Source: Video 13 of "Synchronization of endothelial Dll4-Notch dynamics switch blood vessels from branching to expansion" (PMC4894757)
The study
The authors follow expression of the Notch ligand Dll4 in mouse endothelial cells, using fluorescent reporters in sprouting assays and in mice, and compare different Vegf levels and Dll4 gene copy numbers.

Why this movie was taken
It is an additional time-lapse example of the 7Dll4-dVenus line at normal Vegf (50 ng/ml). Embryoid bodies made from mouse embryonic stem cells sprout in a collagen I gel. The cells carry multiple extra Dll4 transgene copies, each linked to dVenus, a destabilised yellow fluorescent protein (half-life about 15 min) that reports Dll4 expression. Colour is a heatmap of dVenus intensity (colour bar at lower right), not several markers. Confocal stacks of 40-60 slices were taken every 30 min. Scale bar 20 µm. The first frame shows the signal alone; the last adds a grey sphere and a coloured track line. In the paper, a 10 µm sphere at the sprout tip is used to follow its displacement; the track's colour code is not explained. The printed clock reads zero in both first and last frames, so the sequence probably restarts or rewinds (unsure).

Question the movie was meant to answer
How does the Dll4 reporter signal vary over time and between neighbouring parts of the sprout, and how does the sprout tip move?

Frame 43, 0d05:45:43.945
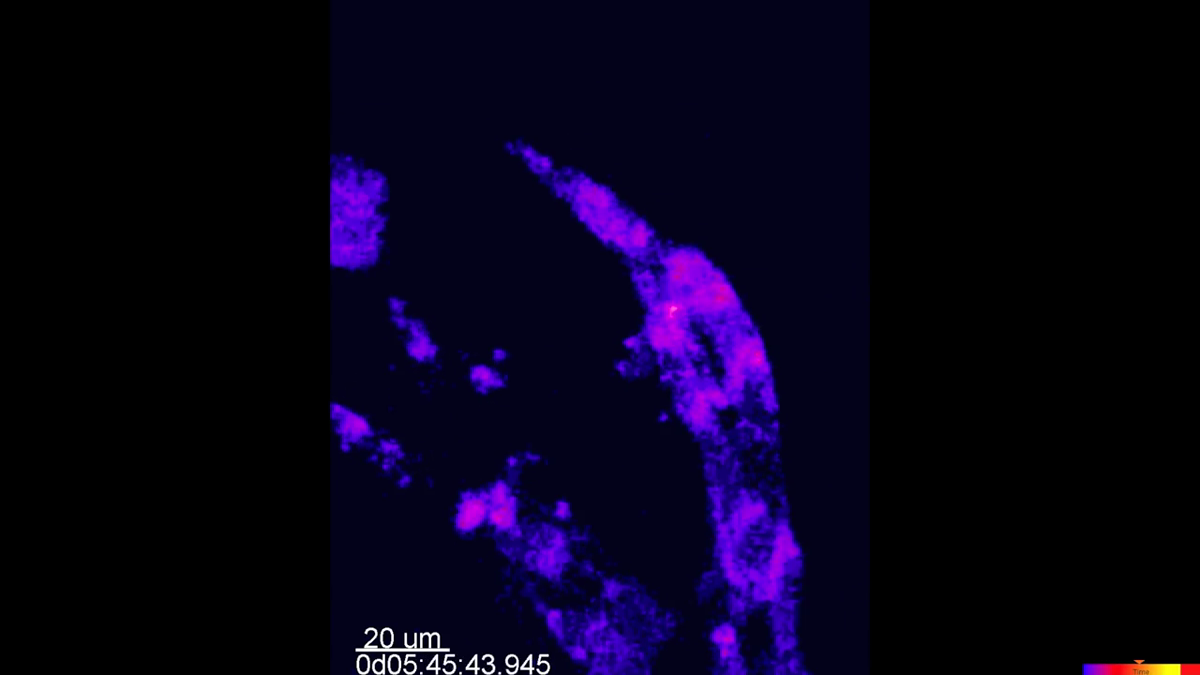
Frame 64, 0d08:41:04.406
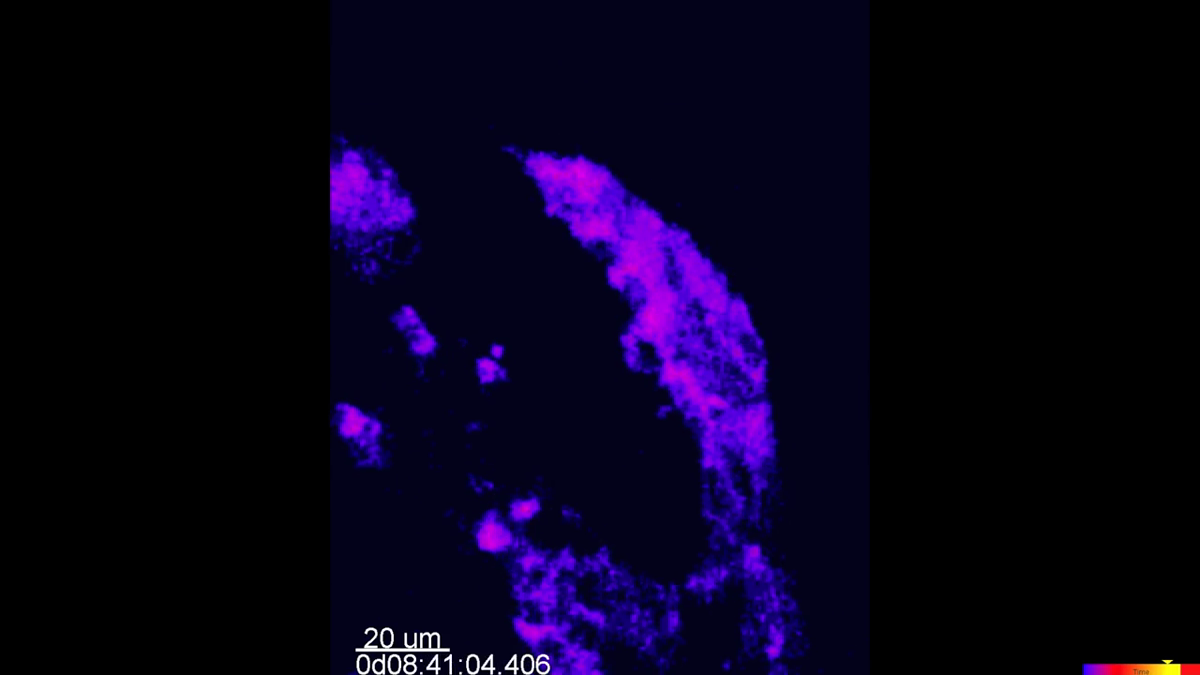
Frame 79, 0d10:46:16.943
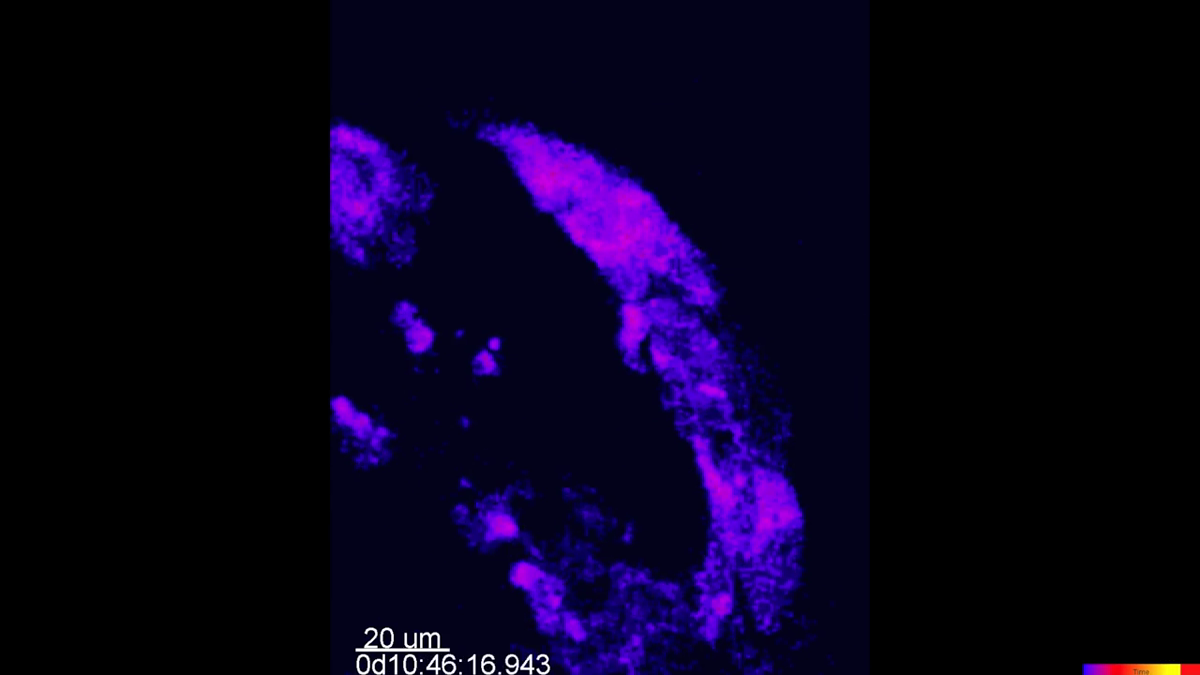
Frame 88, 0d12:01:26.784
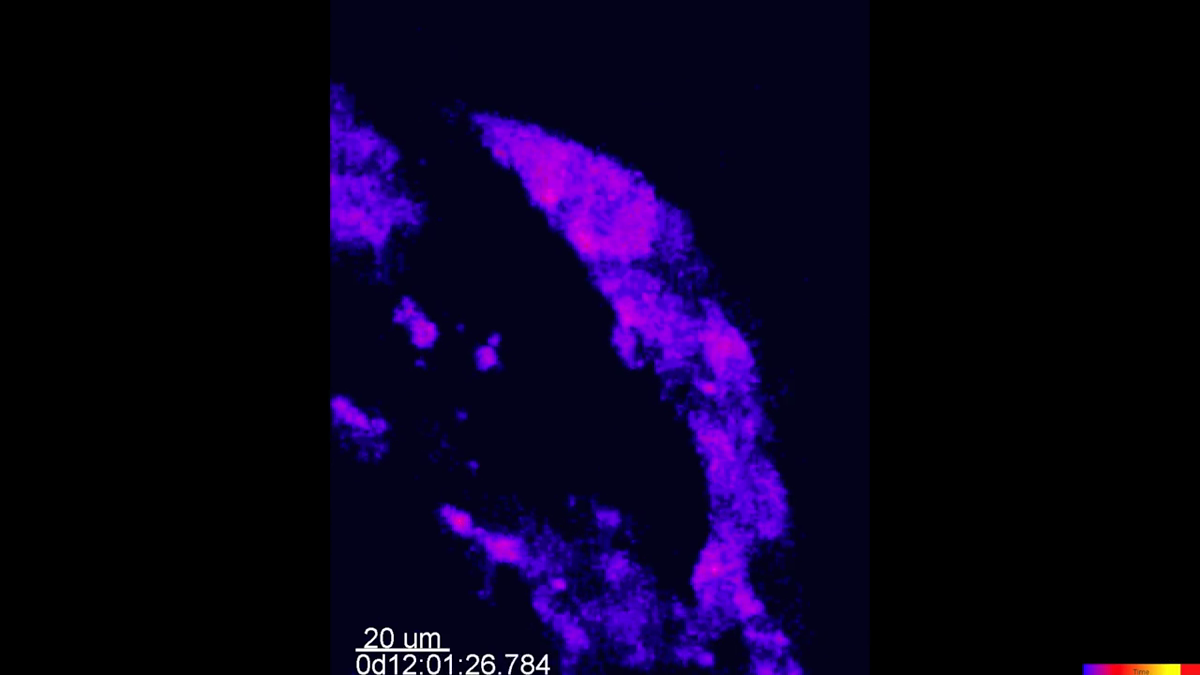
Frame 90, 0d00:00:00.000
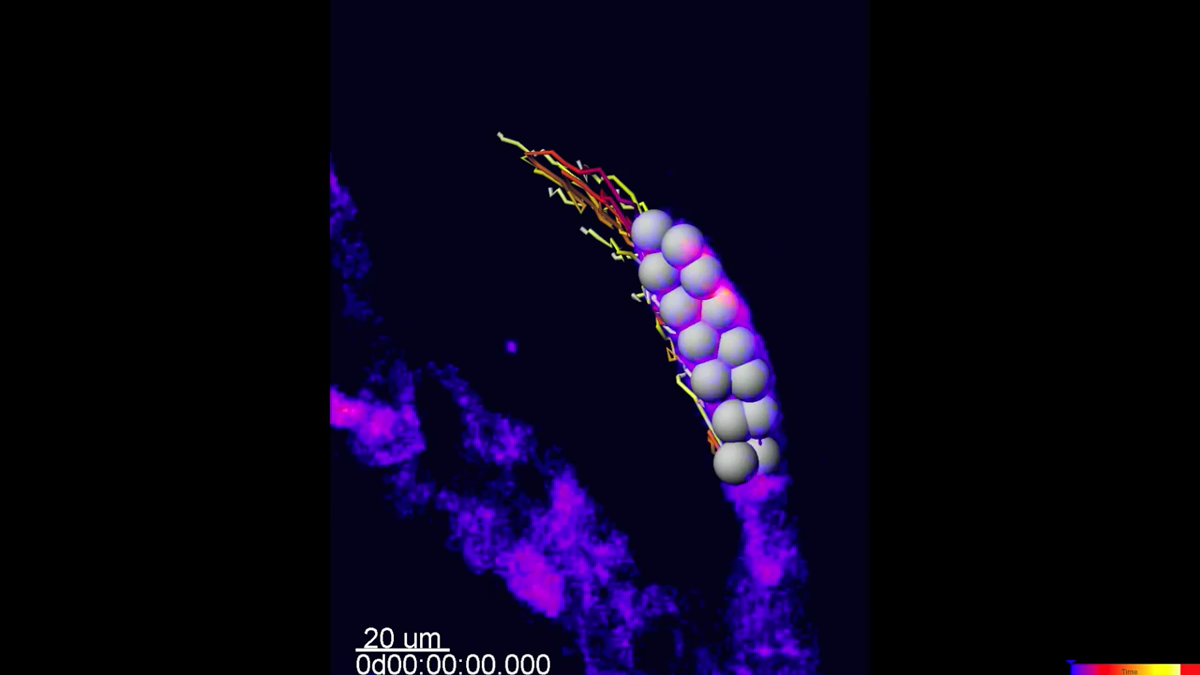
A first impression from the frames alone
Dll4-expressing bodies travel up the stalk in successive waves, faster than the tip and even while the tip retracts. Seen: a bright base domain moves about 40 µm forward between roughly 5 h 20 and 7 h 25, partly during tip retraction. A second body follows about 20 µm after 7 h and dims. Another travels about 60 µm after 10 h and stays a distinct peak as the stalk widens around it. Tip net advance is only about 3 µm per hour. Known: in aortic explants, sprouts need cells supplied from the base (PMC6594931). Inference: cells are recruited in bouts, decoupled from tip motion, and carry active Dll4 expression, because a reporter with a 15 min half-life must be renewed along the way. The bouts could make the Dll4 level at a fixed position fluctuate without any cell changing its expression.

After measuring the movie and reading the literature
Dll4-bright bodies run up a vessel sprout
In one growing vessel sprout, two clear cell-sized bodies (and a third, weaker one) carrying the Dll4 reporter travelled from the base up the stalk at roughly 15-30 micrometres per hour, one of them while the tip was pulling back, which fits the already known shuffling of cells inside sprouts.

What cannot be tested comes first: the movie has no nuclear label and is a projection, so whether a nucleus travels with each signal, and at what depth, stays open.

What is seen: bright bodies enter the dark stalk from the base and move toward the tip. I count three in this one sprout, two clear and one weak. The first, a spindle on the outer edge, covers about 50 µm at 13-30 µm/h; during its run the tip withdraws about 16 µm. The third, rounded and bulging the border, covers about 70 µm in 2.5 h. The tip gains 3.4 µm/h net, but its fastest steps reach 15.6 µm/h, so the bodies outpace its net advance rather than every step. Shuffling time removes the forward bias on the outer side (0 of 500 as strong at 4-8.4 h, p=0.006 at 8.4-12 h), and debris excludes drift.

Several measurements went against a stronger story. The outer stalk is already forward-biased before the first body (p=0.012), the inner half shows no overall bias (p=0.26), and a first cruder test was marginal (p=0.067). Brightness stays constant on an unrecentred path for only one of three bodies (CV 0.14 against 0.64-1.16). None of the three overlaps an analysis sphere in the projected overlay, the nearest ending about 3 µm away. I therefore withdraw the idea that these bodies shaped the paper's sphere traces.

Repeats are thin: one of three tested movies, Video 10 of the 3Dll4 line; Videos 7 and 12 were not significant and two more were unsuitable.

The likeliest reading is cells migrating along the stalk, about 75%. Persistent shape, the deformed border and speeds like those of tracked nuclei in aortic sprouts (PMC6594931) support it. That the cells keep transcribing Dll4 is inferred from the 15 min half-life. 'Bouts' and general 'decoupling' from the tip are not established.

It is also not very new. Cell mixing in sprouts is known. The source paper's Fig 4 supplement 1 shows two dVenus-positive cells leaving the base, the follower catching the leader at nearly 20 µm/h by eye, and plots real two-fold changes within each cell. Left over is a measured case in the 7Dll4 line, one run coinciding with tip retraction, and a modest caution that signal at a fixed stalk point can change because a cell passes. Nuclear tracking in the original stacks would decide.

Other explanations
Expression wave through stationary cells, about 15%: gives moving peaks; the changing brightness of bodies 1 and 2 would fit. Against: the outline bulges with body 3, and shapes persist. Not excluded without nuclei.
Bulk forward movement of the stalk, about 7%: the forward bias at 0-4 h (7 µm/h) shows that some exists. Against: the outer bodies move 2-4 times faster and the inner half does not follow.
Drift, display scaling or repeated frames, under 3%: debris moves 4 µm or less; repeats removed.
Sub-case of migration, not excluded: cells crawl on the sprout surface or at another depth rather than inside its wall; a projection cannot tell.

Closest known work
PMC6594931 (opened by passages), nearest: tracked nuclei in aortic sprouts move forward and back at similar speeds, overtake, make U-turns; elongation needs supply from the base. Different: no Dll4 reporter, no embryoid body.
PMC4654812 (opened by passages): models cell mixing and summarises Jakobsson and Arima, who tracked cells moving forward and backward in sprouts; Arima found overtaking rates unaffected by Notch inhibition. Different: simulation, no reporter.
The source paper PMC4894757, Fig 4 supplement 1: reporter-bearing cells moving from the base, follower catching leader, 3Dll4.
PMC4961802 and PMC10942579 seen as abstracts only.
Left as new: measured speeds of Dll4-reporter bodies along an intact 7Dll4 stalk, one run during tip retraction. A small increment.

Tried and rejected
My first report said that bodies reach the sphere-covered volume; the measured overlay found 0 of 3 overlapping a sphere, so that is withdrawn. It also used re-centred discs for the brightness contrast; the unbiased path supports only body 3. First permutation statistic marginal (p=0.067). The 0-4 h control was not clean (p=0.012) and the inner half was null overall (p=0.26). The first centreline cut the tip off at 132 µm and was extended. Kymographs of Videos 7 and 8 that ran into the sphere overlay were discarded. A ring-like body at f43 with a dark centre may be a gap between cells and is not used; bodies at f73 and f76 gave no hollow centre at the chosen points. Backward inner motion is only a lead.

